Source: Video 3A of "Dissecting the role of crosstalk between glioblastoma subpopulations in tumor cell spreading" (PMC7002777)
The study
The authors grow two engineered versions of the human glioblastoma line U87, one overexpressing wild-type EGFR (U87EGFRwt) and one expressing the constitutively active mutant EGFRvIII (U87EGFRvIII), and test how signals between them, and inhibitors such as the Src family inhibitor dasatinib, bear on cell movement and spacing.

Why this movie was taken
It is the untreated condition of a scratch-wound assay; a companion movie (3B) shows the same co-culture with 100 nM dasatinib. U87EGFRwt and U87EGFRvIII cells, stated ratio 9:1, were grown together on laminin in a 96-well plate to a nearly confluent layer, and a linear wound was made with a wound-making tool. Single panel, labelled "co-culture". Greyscale images from an IncuCyte S3 live-cell system; no fluorescent marker is shown, so the two cell types cannot be told apart by colour. Images were taken every hour; the printed clock runs from 0 to 24 h. Scale bar 600 µm; field 1.46 x 1.97 mm.

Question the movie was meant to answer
How do the cells of the untreated co-culture behave around the scratched area over 24 h?

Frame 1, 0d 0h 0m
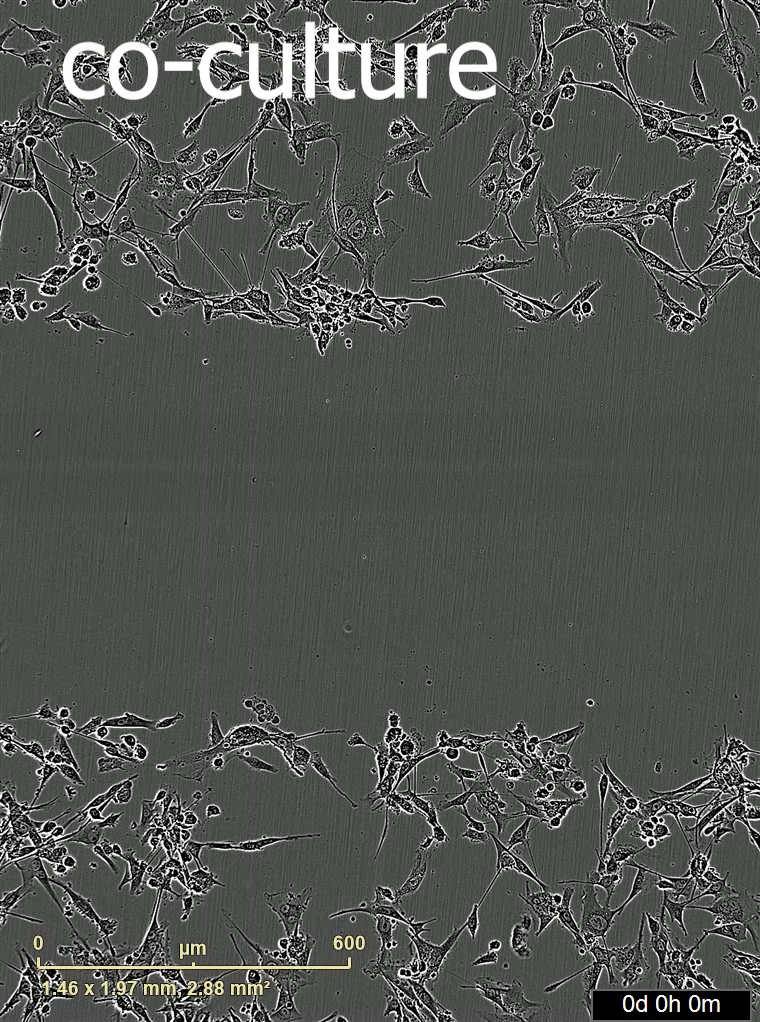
This is a two-population model of glioblastoma: U87 cells overexpressing wild-type EGFR, which needs ligand to signal fully, mixed about 9:1 with cells carrying EGFRvIII, which lacks part of the ligand-binding region and signals constitutively. In other work, EGFR and Src family kinases drive actin protrusion and turnover of integrin adhesions, here to laminin, and EGFRvIII cells release factors that can act on their wild-type neighbours. The wound gives the cells free laminin on one side, so the movie tests whether they enter it, how fast, and whether as a sheet or as individuals. Without a marker, no cell can be assigned to either type.

The wound has just been made, and a strip roughly 750 µm wide is essentially free of cells. The cells beside it are spindle-shaped or stellate with long thin processes, linked into strands and clumps around open spaces, rather than a cohesive epithelial-like sheet; U87 cells usually behave as mesenchymal, loosely attached cells. Many margin cells lie along the wound edge, and few protrusions reach into the gap, so directed invasion has not begun. Rounded, bright-rimmed cells within clumps and at the margins may be loosely attached, dividing or damaged by scratching; one frame cannot tell which.

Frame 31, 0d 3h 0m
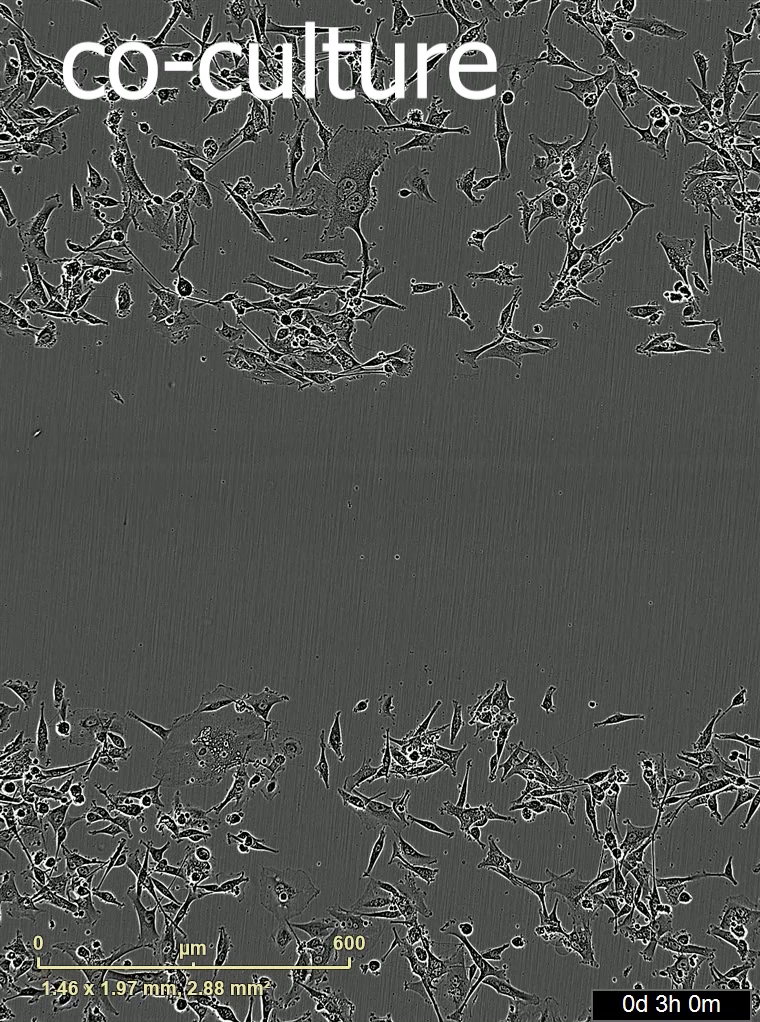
The margin cells are re-spreading on laminin and beginning to enter the wound. Within the first hour the clump of rounded cells on the upper margin flattens into broad and spindle-shaped cells, and by 3 h it bulges roughly 70 µm further into the gap. The opposite edge advances less, by a few tens of µm. Much of this early gain is therefore probably spreading and relaxation of crowded cells, with migration adding to it. The flattening suggests that many rounded cells were loosely attached rather than dying.

Behind the edges, long thin processes are lost and the strands loosen into shorter, more separate cells, as expected if old adhesions release while new protrusions form. Some cells at the lower margin stand alone ahead of their neighbours, and very large, thin cells spread near both edges, so the advance is uneven and not sheet-like. EGFR–Src signalling could drive this protrusion, but this untreated movie alone cannot show it.

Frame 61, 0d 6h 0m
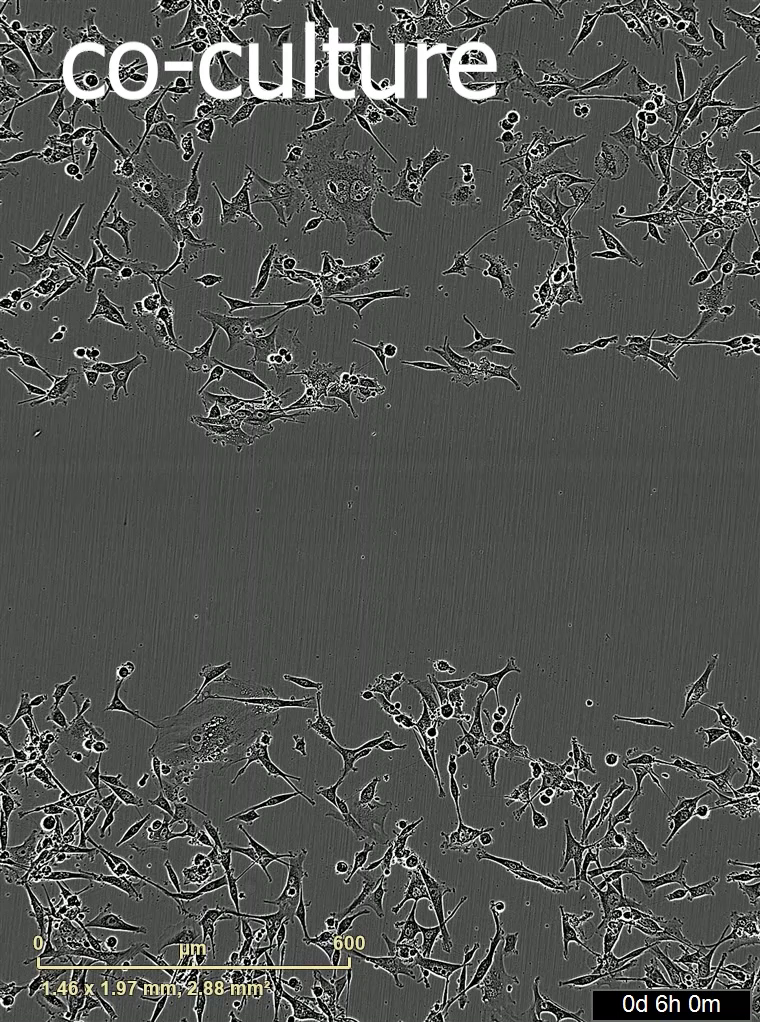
The upper-margin group has moved from spreading to true migration. Its front speeds up, from about 30 µm in the first hour to about 45 µm in the third, roughly 115 µm in total, and its rear moves forward too, leaving laminin exposed behind it. Spreading alone would slow down and leave the rear in place. The cells stay close together behind broad, thin, ruffled lamellae facing the gap, which suggests sustained actin-driven protrusion on laminin with rear adhesions releasing. Contact between neighbours may bias protrusion outward.

The lower margin gains only a few tens of µm, mostly through individual spindle cells and small clusters, so the gap narrows to about 400 µm opposite the group. Behind the edges, cells keep rearranging. The giant, apparently multinucleate cell behind the upper margin loses most of its long process and spreads into a rounder shape without advancing, so not every cell responds to free space. Some paired round cells may be dividing, but no division can be followed here at hourly sampling.

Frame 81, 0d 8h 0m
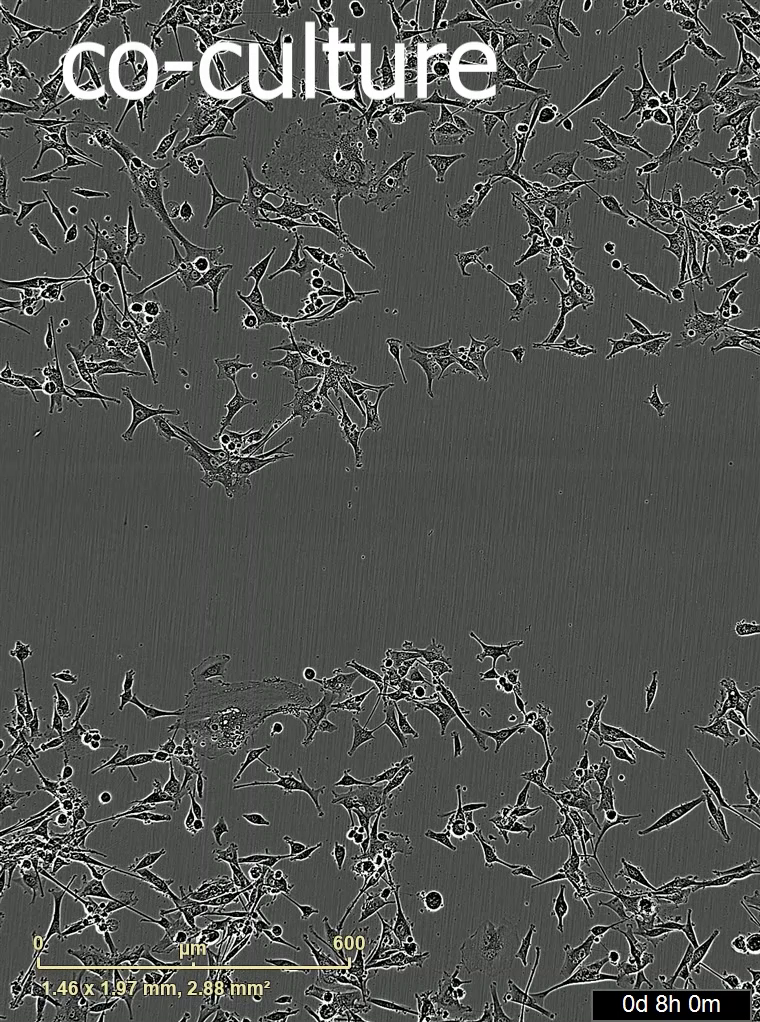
The advance is now carried by different kinds of movement side by side. The upper-margin group keeps its pace, with its front gaining about 45 µm per hour, but it no longer moves as a compact cluster. It draws out into a wedge of a few cells behind one broad lamella, linked by strands to followers with bare laminin opening between them. This suggests strong traction at the front and only weak cohesion behind.

Other cells go alone. One leaves the upper margin's strand by 7 h and is well clear of it at 8 h, while a spindle cell ahead of the lower margin appears to cover about 140 µm in two hours, outpacing the group, so contact is not needed for speed. A lower-margin cell extends forward, then shortens its trailing process, consistent with actomyosin pulling the rear in.

The lower margin still gains only 30–50 µm, and its giant cell spreads mainly along the edge. The gap opposite the wedge is now about 300 µm. Nothing shows whether the fast cells carry EGFRvIII.

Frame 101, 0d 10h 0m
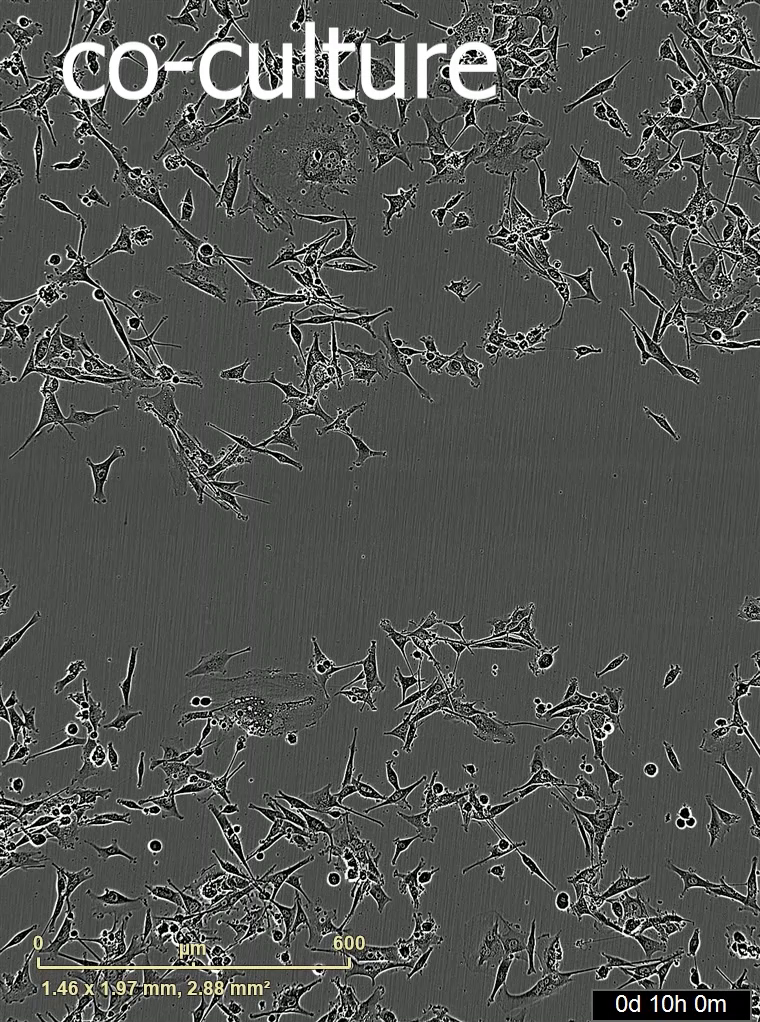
The two margins are evening out: the upper wedge halts while part of the lower margin catches up. The wedge's tip keeps its pace for one more hour, gaining about 40 µm by 9 h, then gains almost nothing by 10 h, as its broad lamella gives way to slender, crossing spindle cells. Their protrusion is probably less coordinated now that pull is split among several axes, although one cell losing its lead could look the same. Beside it, a single cell stands alone in the gap, so the group continues to disperse.

The lower cluster gains roughly 60 µm while opening from a compact clump into a stretched chain around bare laminin, a looser version of what the wedge did earlier. Individual spindle cells also enter farther along, and the gap opposite the wedge falls to about 230–250 µm.

Both giant cells spread or reshape largely in place. Paired round cells appear beside the lower one at 10 h, compatible with a division, but hourly sampling cannot confirm it.

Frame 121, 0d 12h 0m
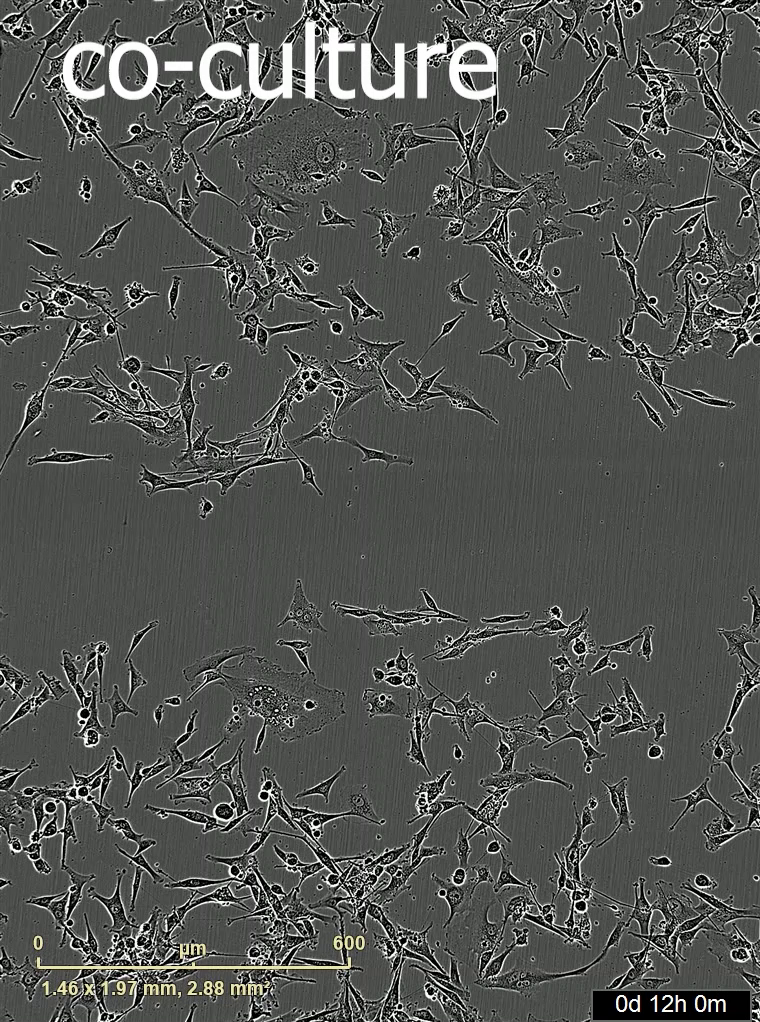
The wound keeps narrowing, but the upper wedge no longer contributes, because many of its leading cells have turned to lie along the wound edge instead of pointing into the gap. The wedge flattens into an arc around bare laminin, and its front falls back about 45 µm over two hours. A lone cell beside it swings from facing the gap to lying parallel to it. In the lower cluster, the cells line up end to end as slender spindles and lose links to those behind. Tension along these chains could pull the cells sideways; alternatively, their polarity may simply not stay fixed. The stall is local: averaged along the wound, each margin still gains about 45 µm, through loose strands and lone cells, and the typical gap falls from roughly 410 to 320 µm.

One lower-margin cell pushes forward hardest: it extends a long process by 11 h, then its body follows, travelling roughly 95 µm in two hours and ending as a fan-shaped cell with two visible nuclei. The narrowest gap is now about 160 µm, helped by this single cell. The lower giant cell spreads wider without advancing.

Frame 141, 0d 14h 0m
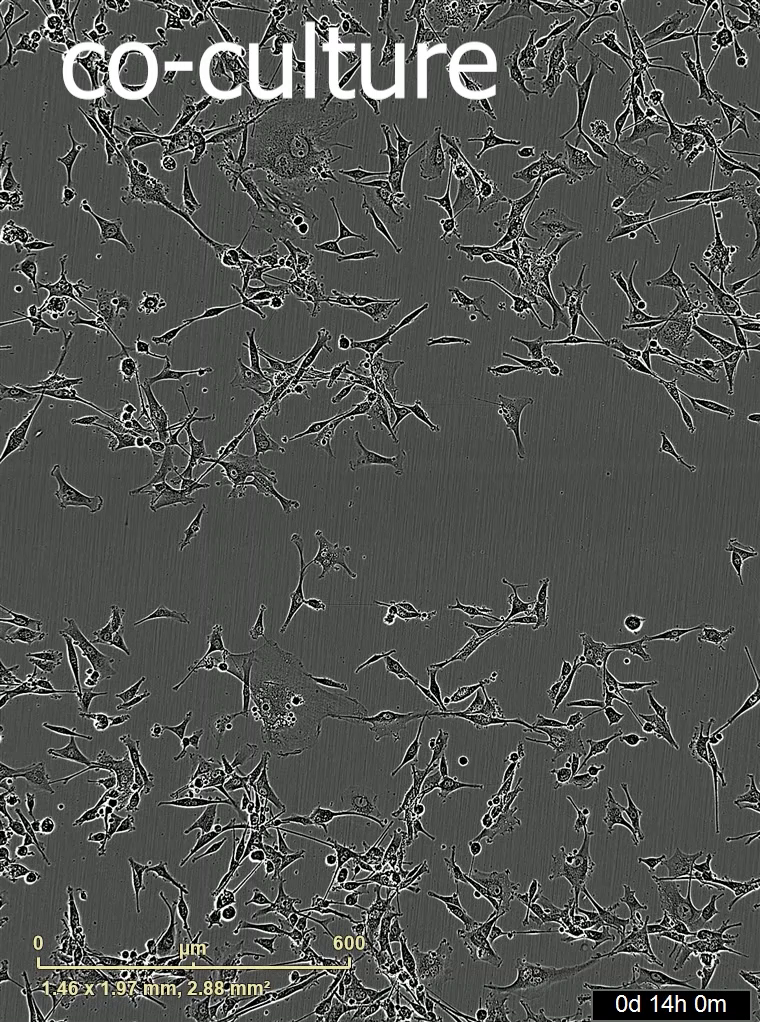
Single cells now do most of the closing, and the edge-aligned arrangement seen at 12 h is breaking up. The fast lower-margin cell pushes on, its tip gaining roughly 60 µm by 13 h with another spindle-shaped cell linked behind it. By 14 h a stellate cell and an elongated cell stand side by side at the front, so the narrowest gap falls to about 50 µm, while elsewhere it remains several times wider.

The row of spindle cells behind them separates into short clusters pointing in different directions, and the upper arc loosens into a diagonal strand and separate cells. This favours unstable polarity over lasting sideways tension. A small rounded cell ahead of the upper group spreads into a spindle by 13 h, then barely moves, probably re-forming adhesions to laminin. The group's own front gains only a few tens of µm.

The lower giant cell redirects its thin lamella from along the margin toward the gap, but its nuclear region stays put: protrusion without traction sufficient to move the body.

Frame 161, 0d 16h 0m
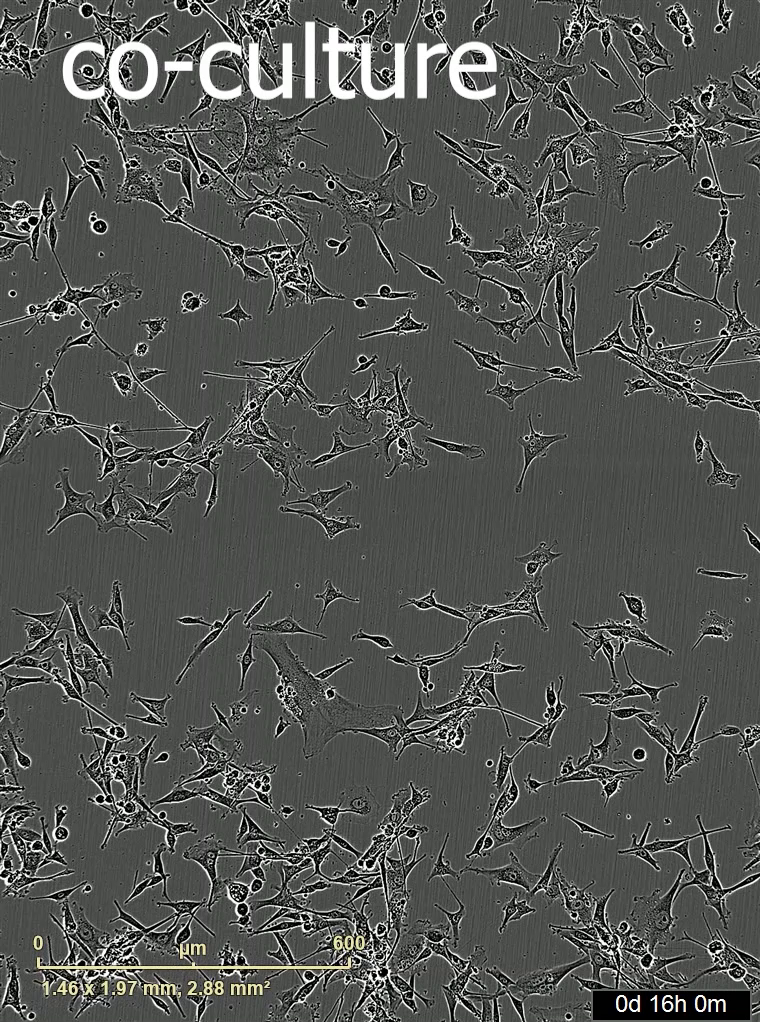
A single cell now crosses the wound. The stellate leader from the lower margin, recognisable by its two nuclei, keeps its heading and reaches the opposite front, where it lies against an upper-margin cell by 16 h. Since 12 h its body has travelled about 170 µm across the gap, at about 50 µm per hour along its path. This is like the mean speeds measured for these lines in other work, which also found a small, highly persistent subpopulation (PMC12921552); nothing here shows its EGFR type. The elongated cell that accompanied it draws back by 15 h and cannot be identified with certainty at 16 h, so persistence differs sharply between neighbours.

Elsewhere, a cell from a lower chain moves about 70 µm ahead by 15 h, rounded on a thin process, then spreads again. A lone cell opposite extends about 60 µm into the gap, which there roughly halves, to about 100 µm. Behind the upper front, a lone round cell becomes two smaller, touching round cells by 15 h, and one is spindle-shaped by 16 h: a probable division.

The lower giant cell narrows into a drawn-out shape, one arm toward the gap and another joined to neighbours, while its vesicle-rich central region barely moves. Its lamella is probably retracting under actomyosin tension between opposing adhesions.

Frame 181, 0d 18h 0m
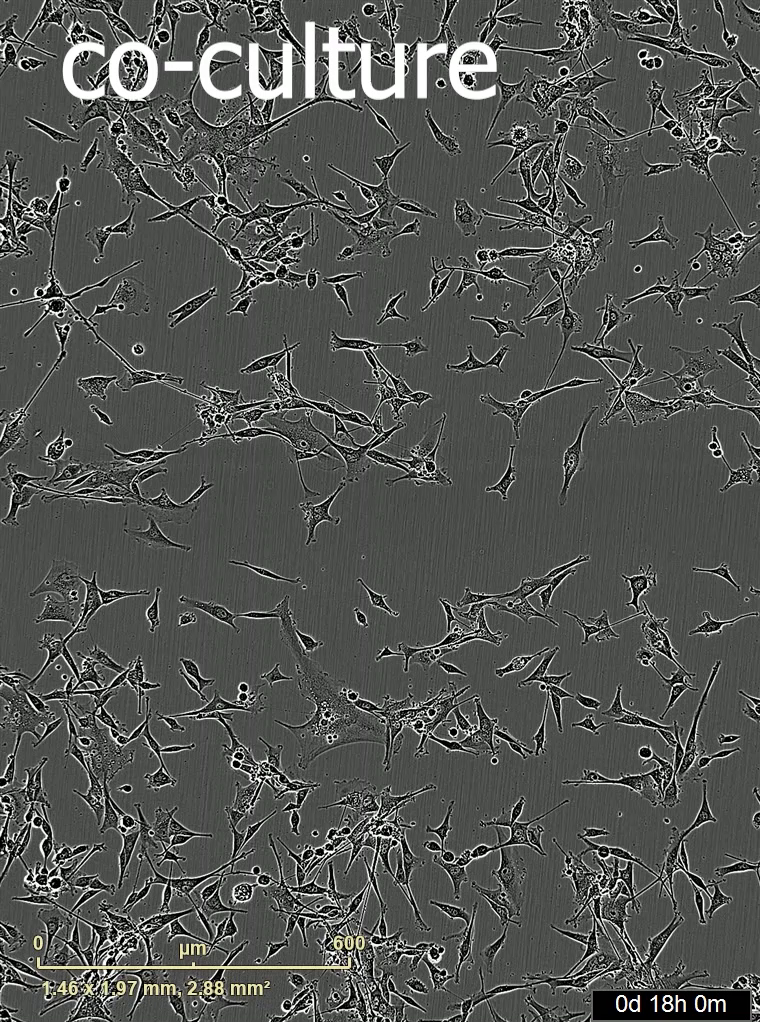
Cells of the two fronts now overlap locally, through rearrangement more than general advance. The binucleate cell that crossed from the lower margin moves a further 45 µm in among the upper cells by 17 h, then stops and by 18 h turns back, sending a protrusion toward the gap. Meeting other cells may have repolarised it, as in contact inhibition of locomotion, though its persistence may simply have run out.

In the upper margin, two clumps separate at 16 h become bridged by elongated cells by 17 h, then draw out into one stretched band running mostly along the edge. A neighbouring cluster flattens into a similar row, so edge alignment returns. It probably recurs as cells link and pull on each other.

The binucleate cell and a spindle cell opposite leave about 70 µm between them, while the gap stays wider elsewhere. A lone upper cell turns from stellate to spindle, facing the gap, but its body gains only about 20 µm. The lower giant cell's gap-facing arm thins into a narrow stalk. Its vesicle-rich centre shifts tens of µm along the margin, suggesting that its other adhesions now win the pull.

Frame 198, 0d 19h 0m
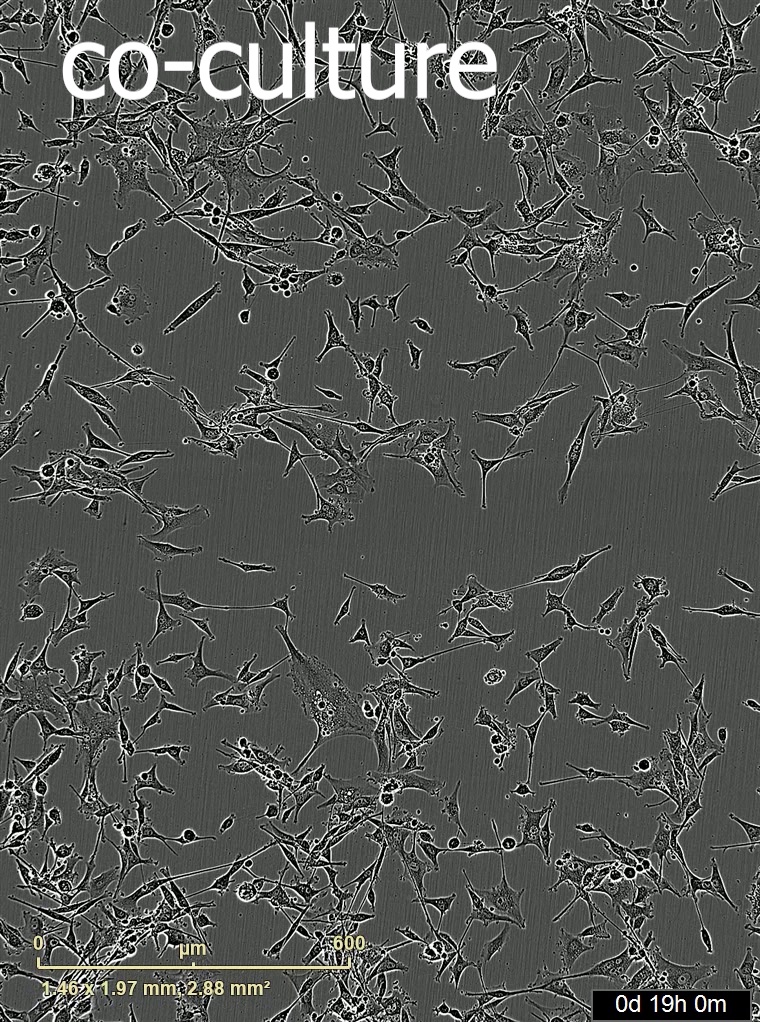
The lower margin is breaking its connections faster than it moves forward. A chain along the edge splits as its leading spindle cell shifts about 45 µm, mostly sideways, leaving only a long thin tether to the cluster behind. This fits weak cohesion, with migrating cells pulling apart.

The stellate cell ahead of the upper band hardly advances, but cells from the band fill in behind it with broad lamellae. Its two nuclei mark it as the cell that came across from the lower margin, so it is not a scout sent out by this band: the small gap-facing group probably contains cells from both sides. Nearby, a single upper-margin cell moves roughly 30 µm into the gap, coming within about 30 µm of a lower spindle cell's process; most of the wound still stands at 100 µm or more.

The lower giant cell withdraws its sheet from the neighbouring cluster, which turns from along the margin to across it, and its gap-facing stalk broadens. The sideways pull inferred at 18 h did not last, probably because those adhesions released. Its vesicle-rich centre still barely moves.

